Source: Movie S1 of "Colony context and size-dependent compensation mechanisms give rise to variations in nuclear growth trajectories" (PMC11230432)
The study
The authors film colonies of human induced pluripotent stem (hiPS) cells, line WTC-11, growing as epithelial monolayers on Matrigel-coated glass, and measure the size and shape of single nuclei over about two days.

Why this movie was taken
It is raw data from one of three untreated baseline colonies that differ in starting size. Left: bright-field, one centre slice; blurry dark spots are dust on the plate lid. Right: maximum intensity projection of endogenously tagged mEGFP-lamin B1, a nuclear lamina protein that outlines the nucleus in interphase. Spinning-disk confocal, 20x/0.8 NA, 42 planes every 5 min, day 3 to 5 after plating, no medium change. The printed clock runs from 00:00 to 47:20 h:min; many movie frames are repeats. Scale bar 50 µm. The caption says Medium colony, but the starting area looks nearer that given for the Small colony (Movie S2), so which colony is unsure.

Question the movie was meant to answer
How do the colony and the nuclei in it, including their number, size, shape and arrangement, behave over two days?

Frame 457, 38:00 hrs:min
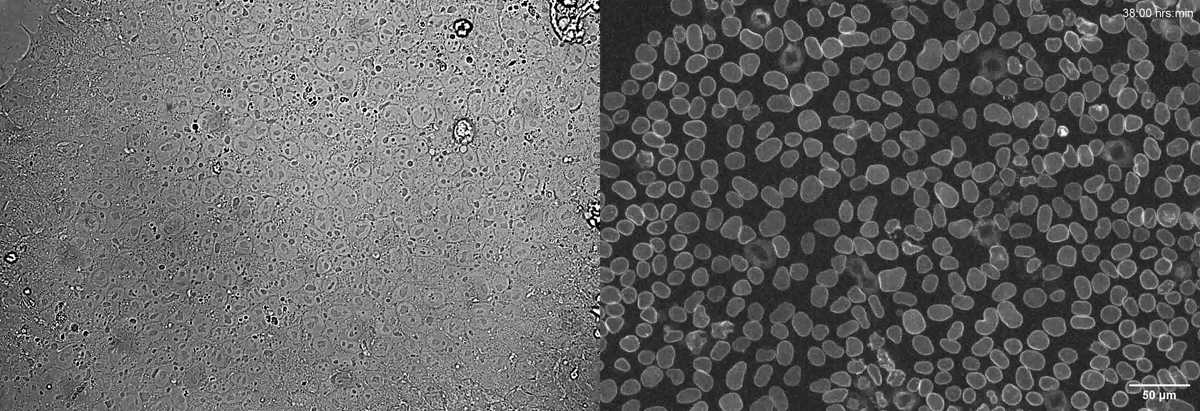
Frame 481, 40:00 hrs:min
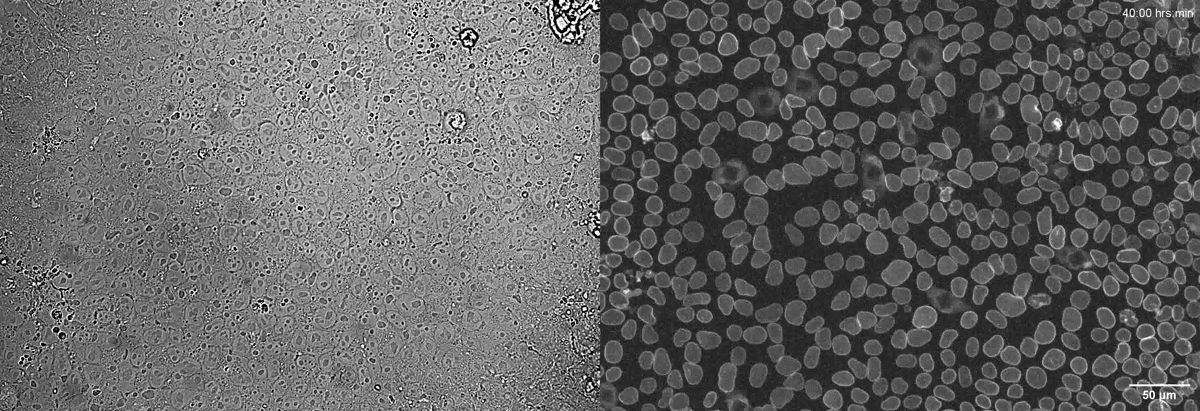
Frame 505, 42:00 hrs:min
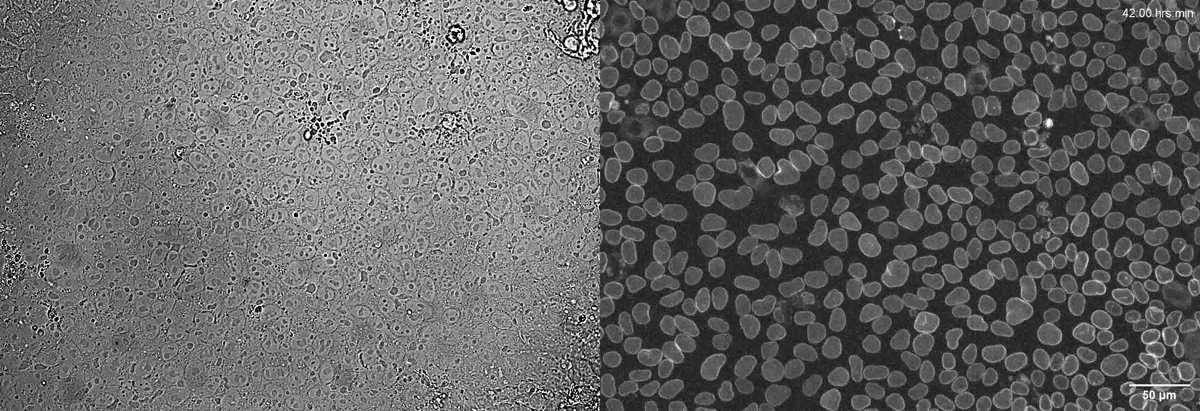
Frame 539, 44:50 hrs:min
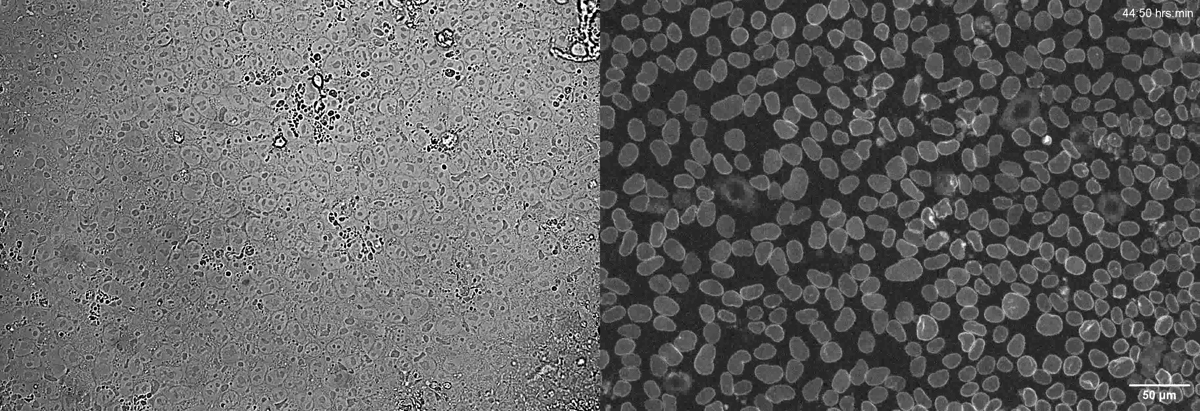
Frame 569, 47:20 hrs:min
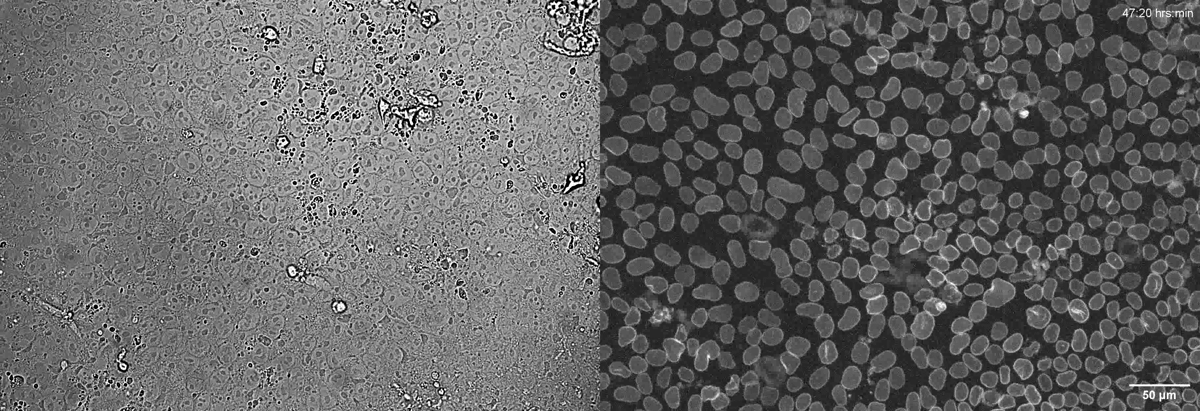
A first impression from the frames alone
Oversized nuclei undergo slow mitosis with unequal or fragmenting products. Seen: one very large nucleus disperses lamin B1 at 38:40, stays hazy for about 45 minutes, and at least three small unequal nuclei lie there by 39:40. Another disperses by about 44:05 and splits at 45:05, and one product becomes lumpy and breaks into lamin-positive vesicles by 45:40. Ordinary cells here usually have rimmed daughters within about 35 minutes. Known: extra centrosomes or tetraploidy can prolong mitosis and cause multipolar division. Inference: a polyploid subpopulation may be dividing badly and adding to late death. Ploidy and spindle shape are not visible.

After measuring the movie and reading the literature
Two overgrown stem cell nuclei divide badly
Two human stem cell nuclei that had grown for a day or more without dividing, and had become very large, then divided slowly, one apparently into three nuclei and the other into two products that both broke up; whether such large nuclei are slow as a group is not established.

First, what is missing. DNA content and spindle poles cannot be seen, so the proposed polyploid subpopulation is untested. My timing was not blind. The group comparison of large and ordinary nuclei does not hold: an earlier p=0.04 left out late track 360, and with it p is about 0.13.

The two reported events are real (2 of 2). Using the segmentation movie of the same colony, I followed each nucleus back through interphase. A was in view for 24.2 h, its birth unseen. B was born small at frame 213 from a division of ordinary length and grew for 26.3 h to about four times its early projected area. Only 12 and 3 of 406 nuclei ended larger.

A stayed without a lamina for about 45-50 min. Three nuclear tracks then began in one frame around the former cell. Three-way division is the simplest reading, but the field edge is close enough to hide a second mother. B stayed hazy for 60-65 min, made two lobes, and both broke up.

B is slow by any comparison here; A lies near the slowest 8% of late divisions, whose median is 40 min. Among other long-interphase nuclei the result is mixed. None of seven ending earlier was slow. Of six late ones, including A and B, three took 45 min or more and three took 25-40 min. One ordinary late cell took 55 min. Colony time predicts duration better (rho 0.51) than size does after correction for time (0.22). Three-way division was seen in 1 of 13, ragged or fragmenting products in 3 of 13.

In Movie S2, at least three of 12 long-interphase nuclei took about 50 min or more, one made three unequal nuclei and one collapsed undivided. Ordinary cells were not timed there.

The paper already describes this class. Fig S6 and Methods report 53 nuclei with growth of about 22-37 h; 21 of 42 that divide have daughters that die at or soon after mitotic exit. It suggests a link to long maternal mitoses by citation; I found no timing or multipolar division in the parts read. PMC6411485 already reports multipolar division and death after abnormal mitosis in human pluripotent cells.

What remains new is small: timing for a few such cells, an apparent three-way split in each of two colonies, and one cell, B, in which overgrowth preceded a bad mitosis and did not follow a long maternal one. Blind timing of all 53 outliers against time-matched neighbours, with DNA content, would decide the rest.

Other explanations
1. Already-polyploid subpopulation. Not testable here (no DNA channel). Against: B was born small from an ordinary-looking division. For: A was already 133-148 um2 when first tracked, larger than the other long tracks at the same age (about 61-115), though it was at the colony edge and its birth was unseen; the three-way split also fits. Extra replication within one interphase remains possible. About 0.3 for DNA content above diploid G2 at mitotic entry.

2. General late slowing of mitosis (crowding, old medium or light). For: median rises from 30 to 40 min, ordinary cell 616 took 55 min, and the group test fails. Against as sole cause: B and track 372 (about 55-60 min) lie beyond most contemporaries, as may S2 track 188 (70 min), which lacks local controls. Contributes with about 0.8 probability; sole cause of the slowness about 0.35.

3. A's third product came from another dividing cell or a neighbour. Against: three tracks start in one frame around the haze centre and no other tracked in-view mother ended there. For: the site is about 10-25 px from the field edge, so an unseen mother cannot be excluded. About 0.15-0.2.

4. Apoptosis rather than mitosis. Against: diffuse lamin ring with dark centre, then lobes; fragments only afterwards. About 0.03.

5. Projection or focus artefact. Against: maximum projection, neighbours sharp. About 0.02.

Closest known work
Nearest: PMC11230432 (source, opened): same class of overgrown, long-interphase cells and daughter death. Left as new: timing of the lamina-free period for a few of them, and one apparent three-way division in each of two colonies.

PMC6411485 (opened by keyword): human pluripotent stem cells; normal division about 29 min, abnormal mitosis in over 30%, multipolar division in fixed routine cultures and after drug-induced tetraploidy, apoptosis after abnormal mitosis. So multipolar division in these cells is known; no link to a spontaneous day-long interphase in the passages read.

Abstract only: PMC5077699, mitotic duration insulated from earlier cell-cycle length, agreeing with the weak dependence here; PMC3208627 and PMC13267767, multipolar mitosis after tetraploidy or genome doubling; PMC7618924, multipolar spindles in human embryos.

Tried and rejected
Not run, no calls left: blind timing, time-matched controls in S2, scoring of S3, births of the other long-interphase cells. Not possible with these movies: DNA content, spindle poles, 3D volume of A and B.

Rejected: that any large nucleus divides slowly (0 of 7 earlier, 3 of 6 late). Withdrawn: the p=0.04 group difference, which omitted late track 360; corrected p is about 0.13.

A ring-template detector for lamina-free cells gave thousands of weak detections and was not used. Gaps over 75 min were excluded as likely mispairings without inspecting each. The automatic area-duration correlation rests on projected area and unverified pairing.

